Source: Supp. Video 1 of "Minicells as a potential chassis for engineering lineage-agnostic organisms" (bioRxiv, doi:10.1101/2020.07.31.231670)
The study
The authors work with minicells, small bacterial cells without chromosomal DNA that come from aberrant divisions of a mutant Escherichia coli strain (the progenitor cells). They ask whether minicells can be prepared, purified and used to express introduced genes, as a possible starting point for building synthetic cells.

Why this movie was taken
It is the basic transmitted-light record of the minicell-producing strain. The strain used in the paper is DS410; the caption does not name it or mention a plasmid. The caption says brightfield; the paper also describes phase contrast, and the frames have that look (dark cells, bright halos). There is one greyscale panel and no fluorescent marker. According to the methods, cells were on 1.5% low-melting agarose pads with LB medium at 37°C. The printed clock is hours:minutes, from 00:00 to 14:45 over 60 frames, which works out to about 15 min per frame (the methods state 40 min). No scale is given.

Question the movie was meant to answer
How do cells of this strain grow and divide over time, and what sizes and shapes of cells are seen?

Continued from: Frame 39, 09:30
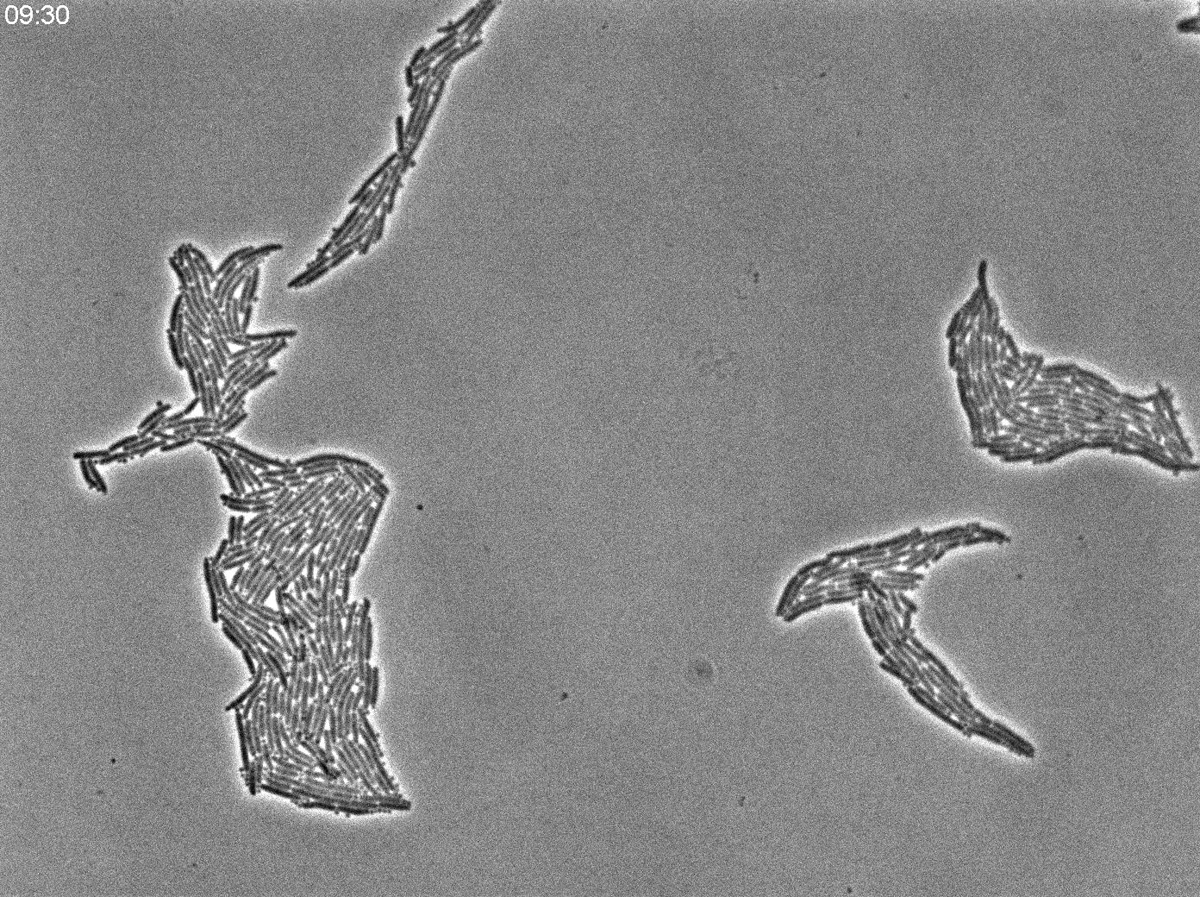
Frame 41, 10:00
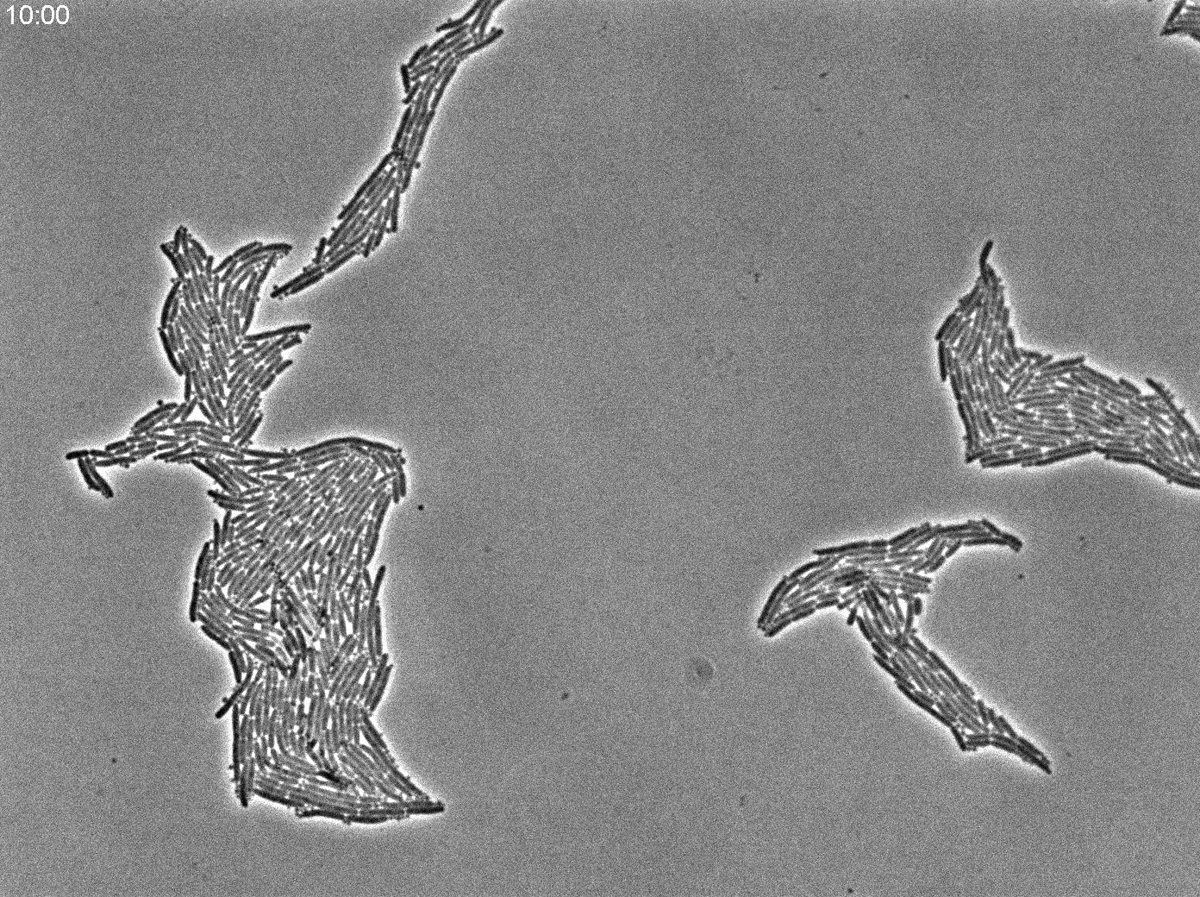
The progenitors are still growing at an undiminished pace, and the two lineages that touched are now merging into one sheet. Their single-file contact has become several rods thick, with cells from both sides lying roughly parallel. The rods along the bundle's lower border extend it by about a quarter in 30 minutes, close to what a 90-minute doubling predicts if most elongation there goes lengthwise, so nutrients and crowding do not yet seem limiting.

Compression still resolves by buckling. Rods at the bundle's upper outer corner fold down along the flank, the V-shaped colony's lower arm kinks near its tip by 10:00, and the thin colony's splayed waist rod lies back alongside its neighbours.

Dark rods persist at the V junction and in the bundle, where more dark dots appear along the seam between differently aligned rods. These could be tilted rod ends or minicells squeezed upward. Margin minicells remain tiny.

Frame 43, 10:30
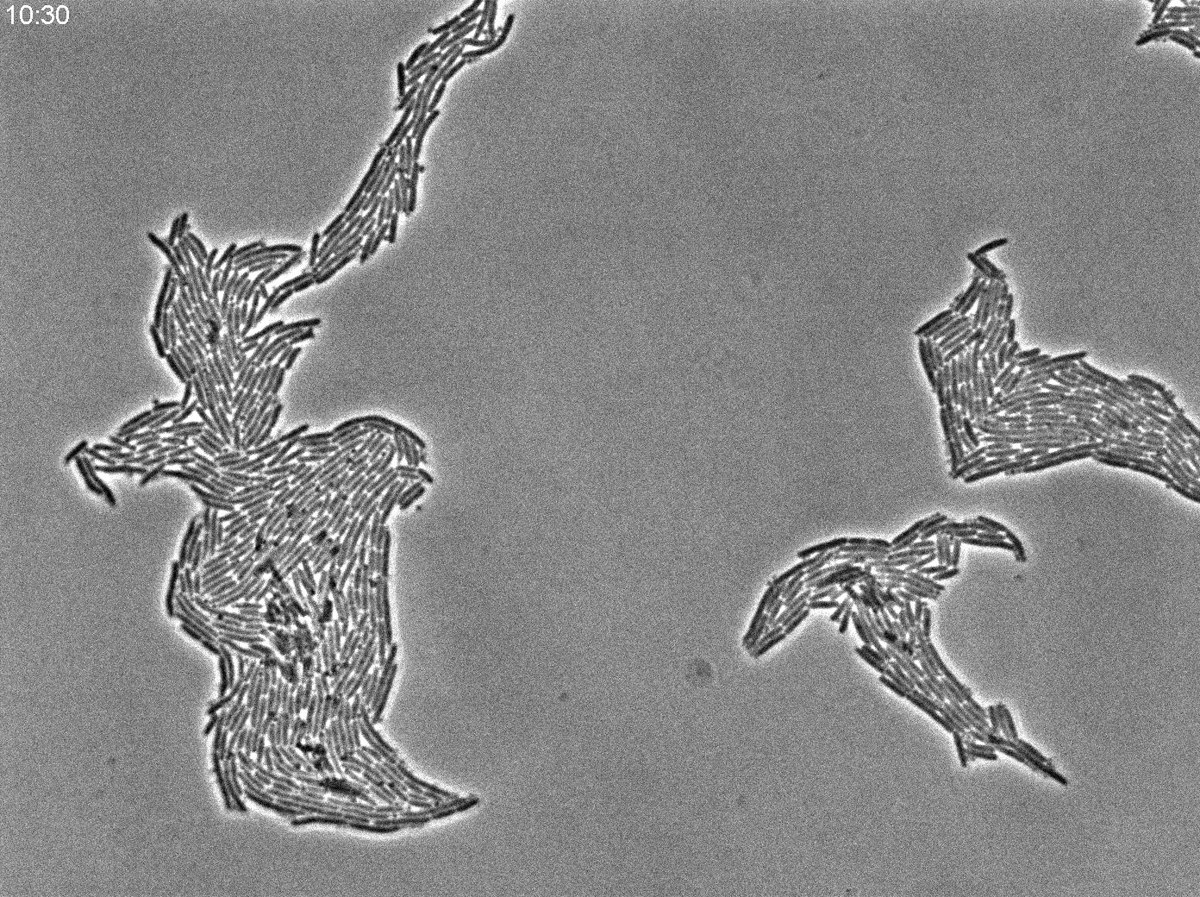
The large bundle is now building a lasting second layer in its crowded interior. The few dark rods along the seam between differently aligned domains become a cluster of overlapping, rod-shaped patches by 10:30, and another patch grows near the lower border. In other *E. coli* colonies under agarose, the second layer starts near the centre, where compression is greatest (PMC4208374); the poor alignment at this seam may also make rods easier to lift. Smaller dark patches also appear inside the left colony and along the V-shaped colony's lower arm. Small dots among the bundle's rods could be minicells or tilted rod ends.

The edges still spread by buckling: rods splay at the V colony's kink, and the right colony's tip folds into a zigzag. The uppermost colony's lower tip reaches the left colony, so three founder lineages are now joined and their boundaries are harder to trace.

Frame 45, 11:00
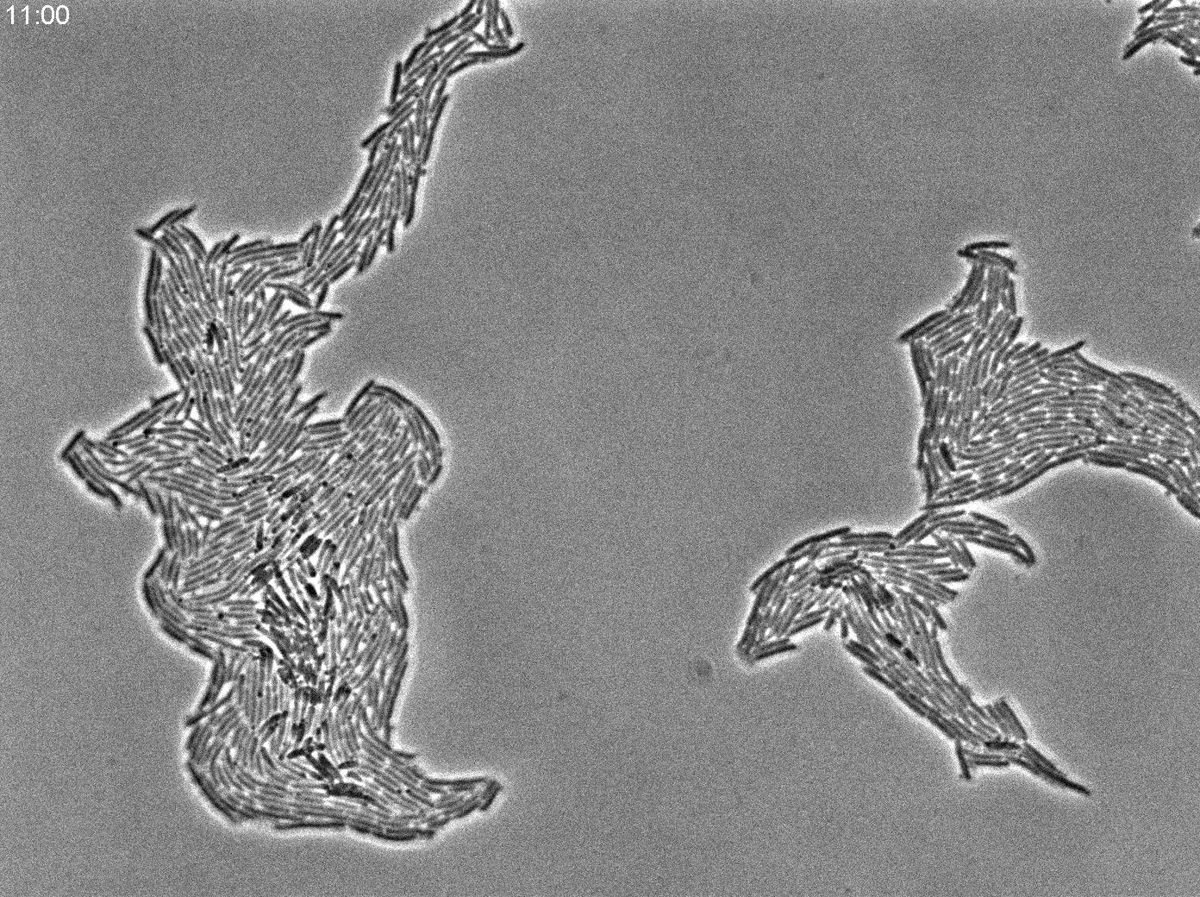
The large bundle's second layer is spreading, probably still fed by rods lifted from the first layer. The central patch appears to cover roughly twice its 10:30 area, whereas a 90-minute doubling would add only about a quarter. Part of that gain may be optical, because the first-layer rods lose sharpness over the same half hour while the dark rods do not, as if the focal plane had moved toward the upper rods. The patch is now a fan of flat-lying rods and stretches down almost to the lower patch, with dark rods scattered between. Once a breach opens, escape may be easier for neighbouring rods.

Outward growth continues too: the bundle widens by about 15 to 20% and lengthens by about 10%, while its pointed tip blunts as rods turn across it. New dark rods appear inside the left and right colonies, so escape is starting there as well.

Dark round dots multiply between aligned rods in the upper bundle, probably minicells wedged upward or tilted rod poles.

By 11:00 the right colony's lower corner reaches the V-shaped colony, so those lineages are meeting too.

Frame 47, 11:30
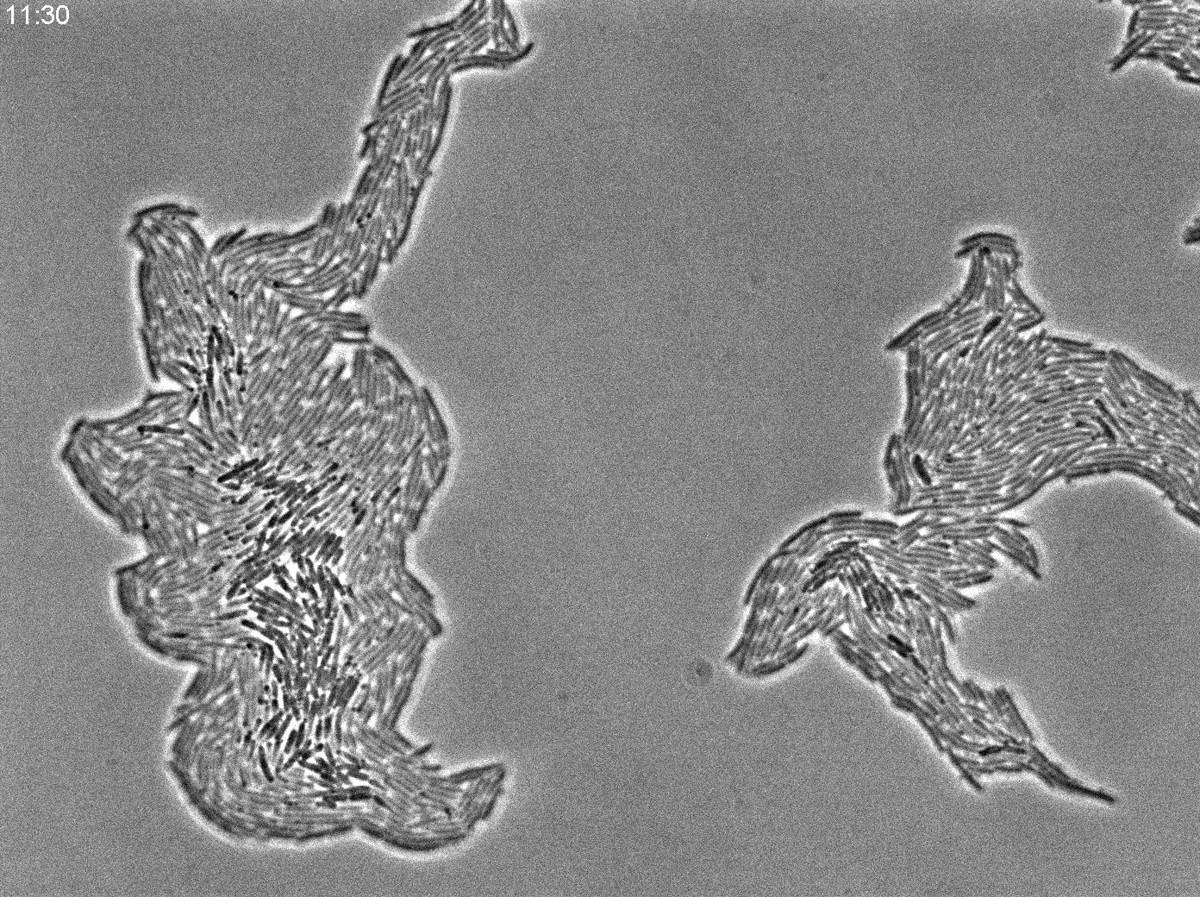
The large bundle's second layer now shows as one continuous sheet along its axis. The central fan and the patches above and below it join by 11:30. The upper rods are sharply defined while the surrounding flat rods blur, so the two lie at different heights, the clearest evidence so far of true layering. The dark-rod area seems at least to double in half an hour, but with the focal plane now closer to the upper layer, how much of that is new escape cannot be told. These upper rods are more loosely packed than those below, though their short look may partly be tilt.

Where round dots lay between aligned rods at 11:00, short dark rods now emerge in the same band. Many of those dots were therefore probably tilting rod poles, although the focus change weakens this; a few remain ambiguous and could be minicells.

Escape also strengthens at the left colony's base, where a few dark rods become a cluster, and at the V junction. The right colony still shows only isolated dark rods.

Sideways spread continues: the bundle's middle widens by roughly a fifth, the notch between its shoulder and the joined colonies above nearly fills, and the right and V-shaped colonies broaden their contact.

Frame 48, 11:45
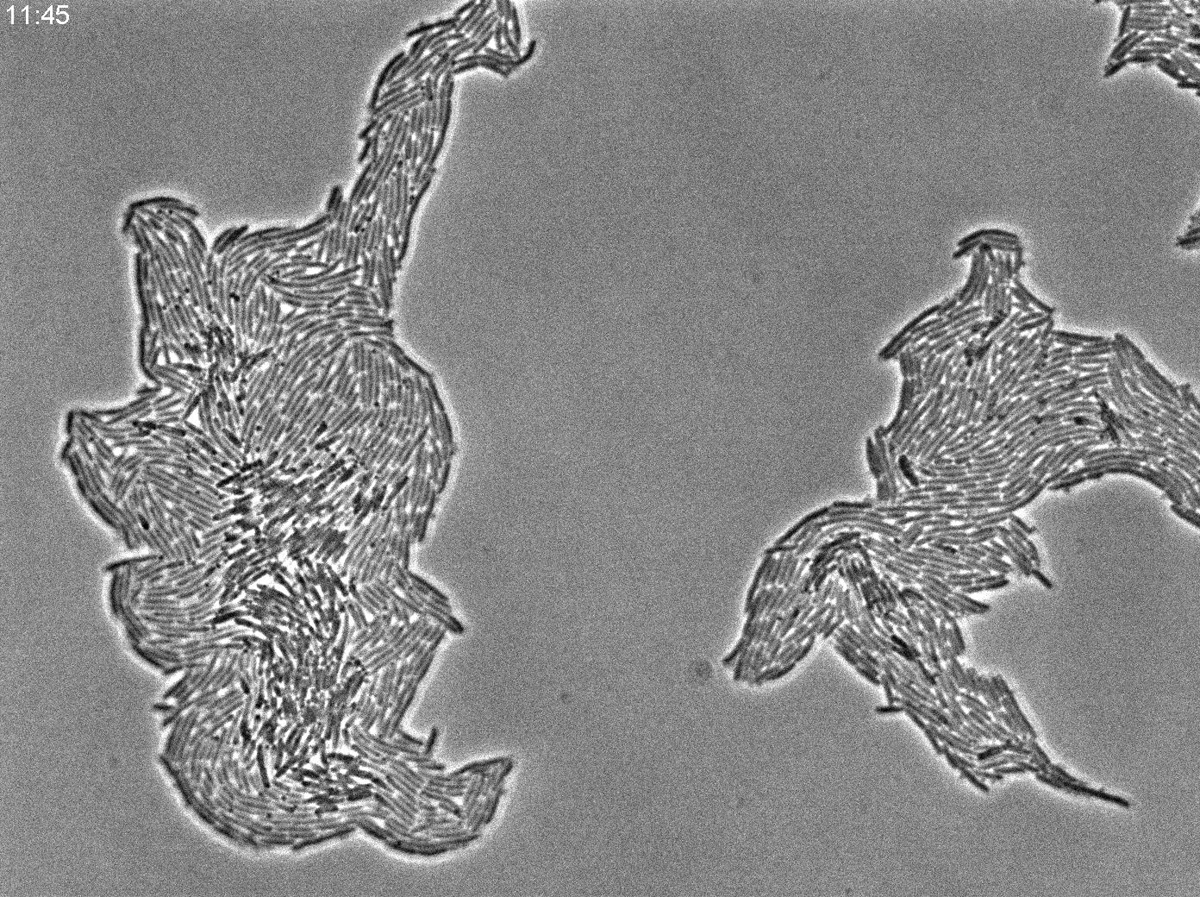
The large bundle's second layer is changing more in arrangement than in extent. The dark-rod sheet covers only a little more area than at 11:30, mainly through scattered rods toward the right flank, so the burst of escape may be easing; one 15-minute interval cannot establish that. Within the sheet, the fan's rods have swung into a curved, denser whorl, while the core below has become a mottle of short profiles and dots. Rods there are probably overlapping or tilted steeply, and some dots could be minicells, but they cannot be told apart. The lower-layer rods look crisper, so a slight focus shift may also be softening the upper layer.

Below, growth continues to close gaps. The notch between the bundle's shoulder and the joined colonies above has filled, making a continuous border, and the right and V-shaped colonies now share a broader, aligned seam. Single rods still hinge outward from the bundle's lower right flank and from the V colony's edges, showing that lateral pressure persists despite upward escape.

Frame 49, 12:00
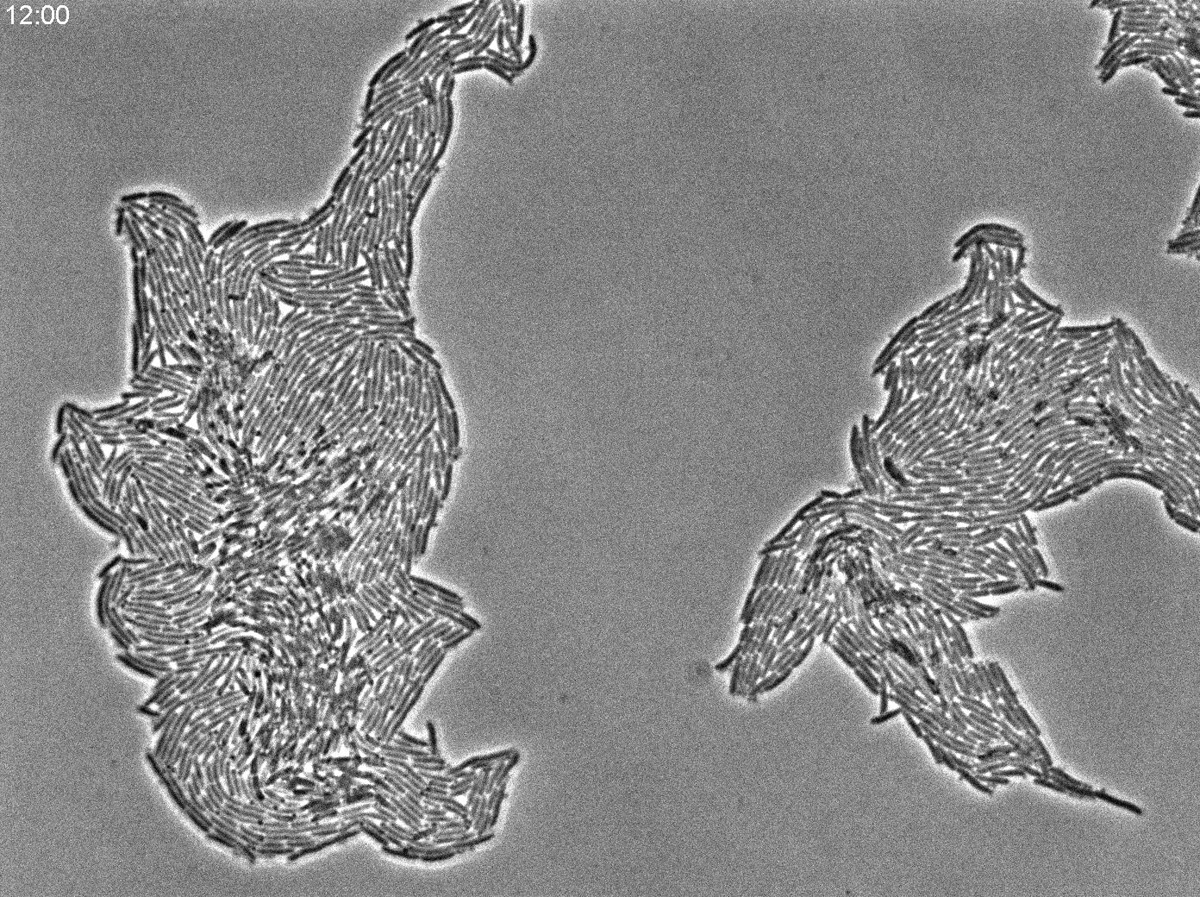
The large bundle's second layer persists, but this view no longer follows it well: the distinct dark rods of the fan and whorl give way to a paler, finer mottle, with two smudged patches just above the whorl. The flat rods at the rim have become much crisper since 11:30, and the dark patches in the right and V-shaped colonies soften too, so the focal plane is probably returning toward the first layer and showing both layers superimposed. The fading is therefore poor evidence that rods dropped back, lysed or began a third layer, and dark-rod area is not a reliable measure of escape here.

Lateral pressure is clearer. The bundle widens by nearly a tenth at its right-flank corner, where hinged rods push outward as a thicker wedge, but only a few percent at its shoulder. On the uppermost colony, rods jutting from its lower flank fold flat, smoothing the border. Minicells cannot be identified within the mottle.

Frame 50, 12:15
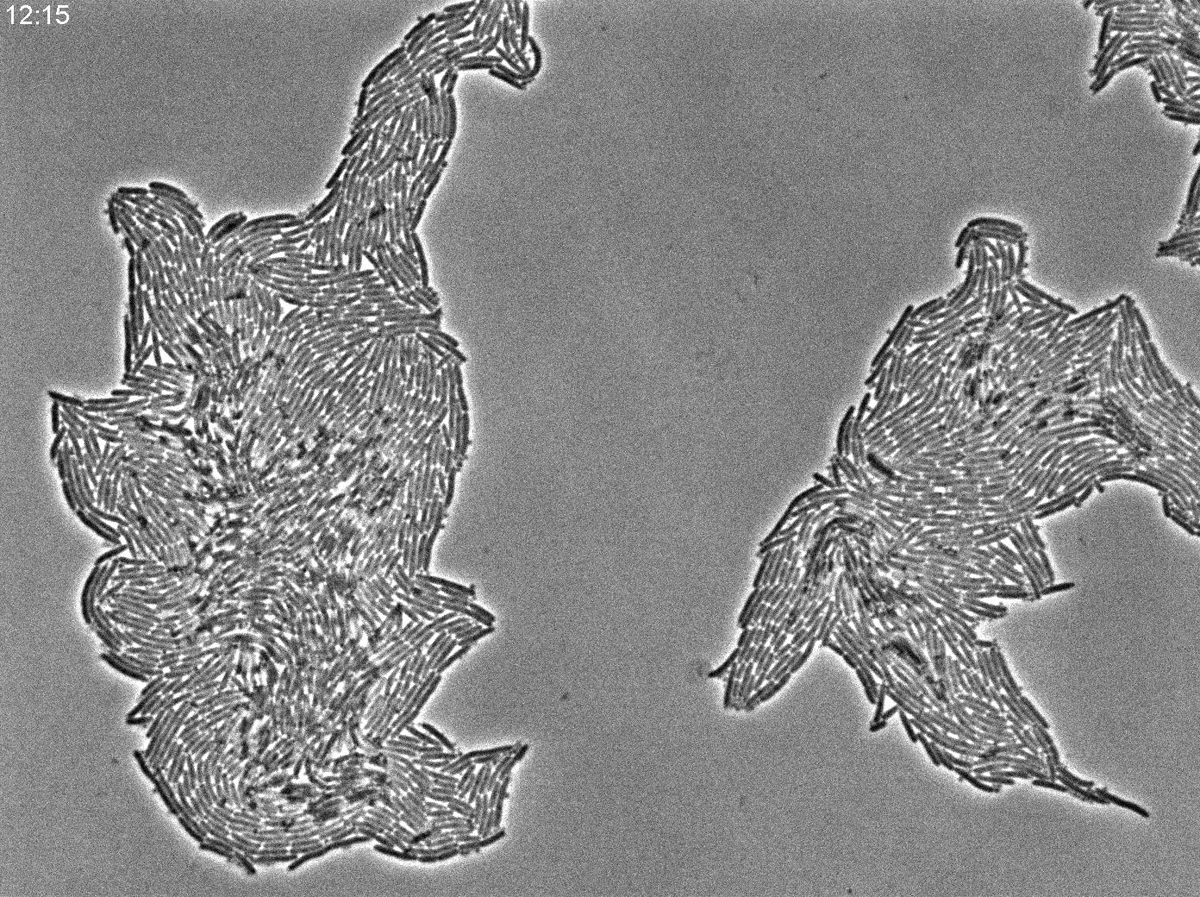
The large bundle's core now shows long, parallel rods curving smoothly through the whorl where the mottle was. These could be upper rods lying down and aligning, but the rim has sharpened again and the core rods run continuously into it, so they are more simply first-layer rods coming back into focus beneath a blurred second layer. The movie cannot show that the upper rods rearranged. The two smudged patches above the whorl persist with little spread, marking places where cells still overlap. Dots and short profiles remain along the upper seam, where minicells and rod poles still cannot be separated.

Lateral growth is measurable. The bundle widens by nearly a tenth at its right-flank corner, partly because the opposite lobe bulges outward, but only about 3% higher up. An upright rod near its lower right end is now replaced by rods lying diagonally, narrowing that notch, while the right colony's upper corner is pushed into a sharp point. Tiny bodies on the bundle's right flank show no visible enlargement, as expected for minicells.

